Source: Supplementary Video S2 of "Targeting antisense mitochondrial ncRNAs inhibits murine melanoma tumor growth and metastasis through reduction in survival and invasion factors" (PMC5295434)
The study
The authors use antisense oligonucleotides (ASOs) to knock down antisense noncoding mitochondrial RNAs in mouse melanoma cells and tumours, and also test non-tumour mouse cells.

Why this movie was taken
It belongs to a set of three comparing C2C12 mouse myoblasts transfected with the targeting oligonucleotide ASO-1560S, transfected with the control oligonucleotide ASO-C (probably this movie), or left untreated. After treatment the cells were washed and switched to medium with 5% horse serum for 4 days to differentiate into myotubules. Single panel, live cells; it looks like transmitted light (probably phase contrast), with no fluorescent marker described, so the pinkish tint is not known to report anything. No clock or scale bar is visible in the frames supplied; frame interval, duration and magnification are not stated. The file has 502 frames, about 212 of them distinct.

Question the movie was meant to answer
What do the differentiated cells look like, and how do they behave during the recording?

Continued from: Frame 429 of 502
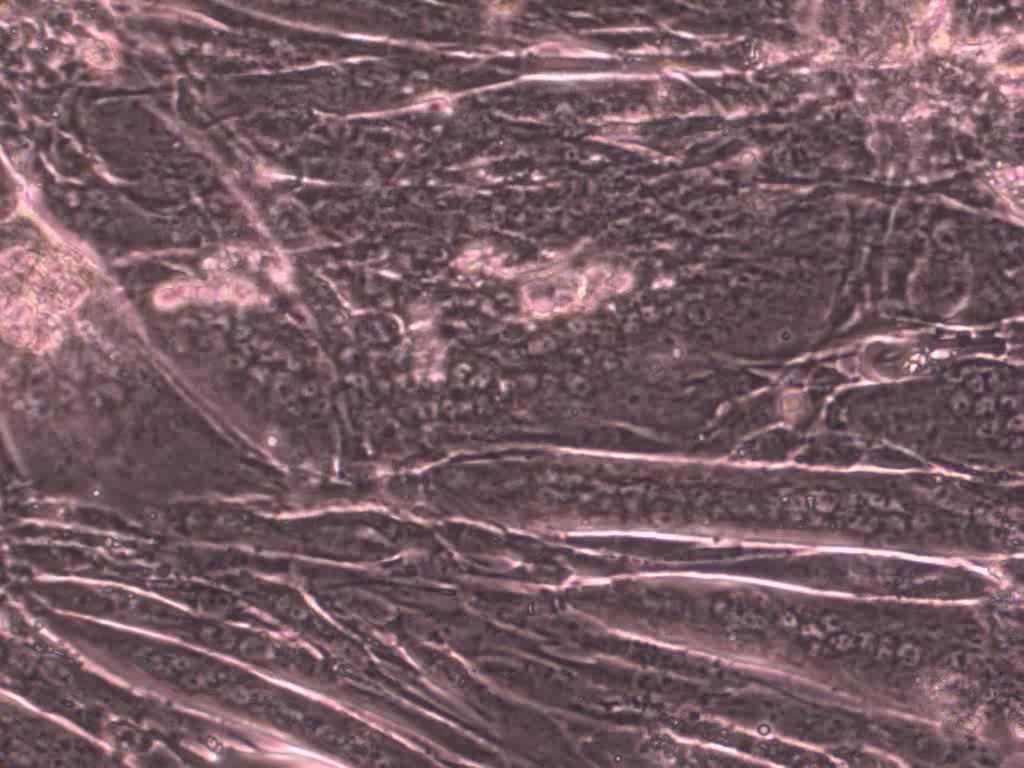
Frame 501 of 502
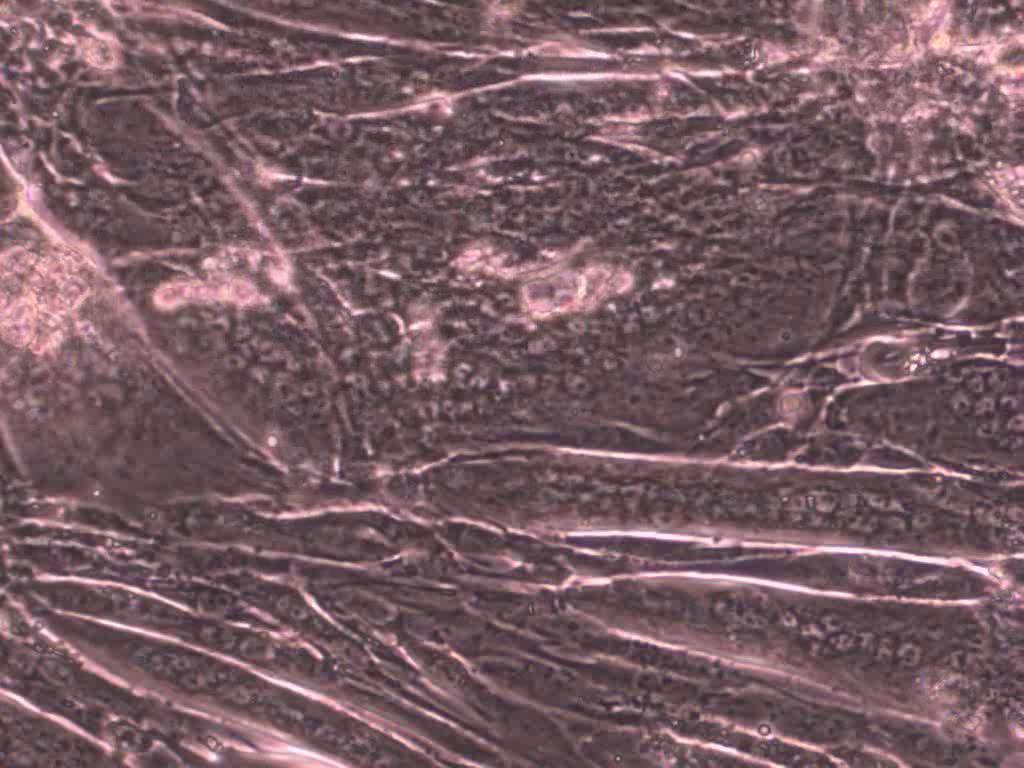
The culture ends still beating. The central muscle contracts seven more times, every 9 to 11 frames, and frame 501 finds it contracted again, as it was in the first frame. The twitches are still full size and regular, with no visible fatigue, retraction or spreading cell death.

This culture, probably treated with ASO-C, has therefore fused into multinucleated muscle and become functional enough to contract repeatedly. Activity is regional: the central muscle and the granular masses at the upper edges move in step, while the lower parallel tubes remain almost motionless. Those tubes may have immature sarcomeres, fire without visibly shortening because attachments hold them, or lack electrical coupling to the active region.

No nerve is described in the culture, so the rhythm is probably generated by the muscle cells themselves. External pacing is not described either, but the frames alone cannot exclude it. They also cannot show how oligonucleotide treatment affects the rate or force of contraction.

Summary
C2C12 myoblasts are known to leave the cell cycle in low serum, fuse and build sarcomeres, which calcium release then makes contract. The fused stage is already present at frame 1: parallel myotubes, rows of nuclei, and a broad central area of crowded nuclei that is probably a flattened syncytium or overlapping tubes. The main event is rhythmic contraction. The central muscle is contracted at frame 1 and twitches 49 more times by frame 501, about every 10 frames. Each twitch pulls the nuclei by up to about a third of their width within about a frame, and most of the return takes two or three. Granular masses at the upper edges move in step, in other directions. The lower parallel tubes stay almost motionless, with no visible retraction, new fusion or spreading cell death.

Beside the tubes, a bright band in one branched cell fades over roughly the first 350 frames. An oval body, partly visible from the start, gains a complete rim. Real times are unknown.

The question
The movie answers it for this culture. Frames 1, 91 and 501 show long, attached, multinucleated muscle with some unfused branched cells and bright clumps. Frames 1 to 3 show a relaxation, 9 to 11 a contraction, and the cycle repeats with little change in size, so the cells are functional as well as fused. The supplied kymograph misses this because its line crosses the branched cell and quiet lower tubes.

If this is ASO-C, fusion and contraction survived the control oligonucleotide. Still stretches of the companion movies, listed as ASO-1560S and untreated, also show local twitches about every 9 to 10 frames, so contraction is not unique to this culture. The companions pan across different fields, so rate and force cannot be compared fairly.

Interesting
First, the central sheet and distant granular masses move within about a frame of each other. They may be electrically coupled, as suggested for cultured rat myotubes (PMC5095645), or pulled mechanically by one active region. The similar rhythm in all three cultures also leaves undescribed external pacing possible. Fast calcium imaging with a myosin inhibitor would separate coupling from pulling, and a gap-junction blocker would test the link.

Second, contraction is uneven. The tissue near the diagonal strand is stretched by about 2% while that toward and past the clumps shortens by a little over 1%, and the lower tubes do not shorten. I am confident of the pattern, less so of its cause: immature sarcomeres, stiff attachments or no excitation. Calcium imaging followed by sarcomere staining in the same field would show which.

Third, the oval body in the branched cell could be a nucleus or cell body revealed as overlying membrane thins, or a vacuole. I am fairly sure of the change, but unsure of its identity. Membrane and nuclear dyes at several depths would settle it.

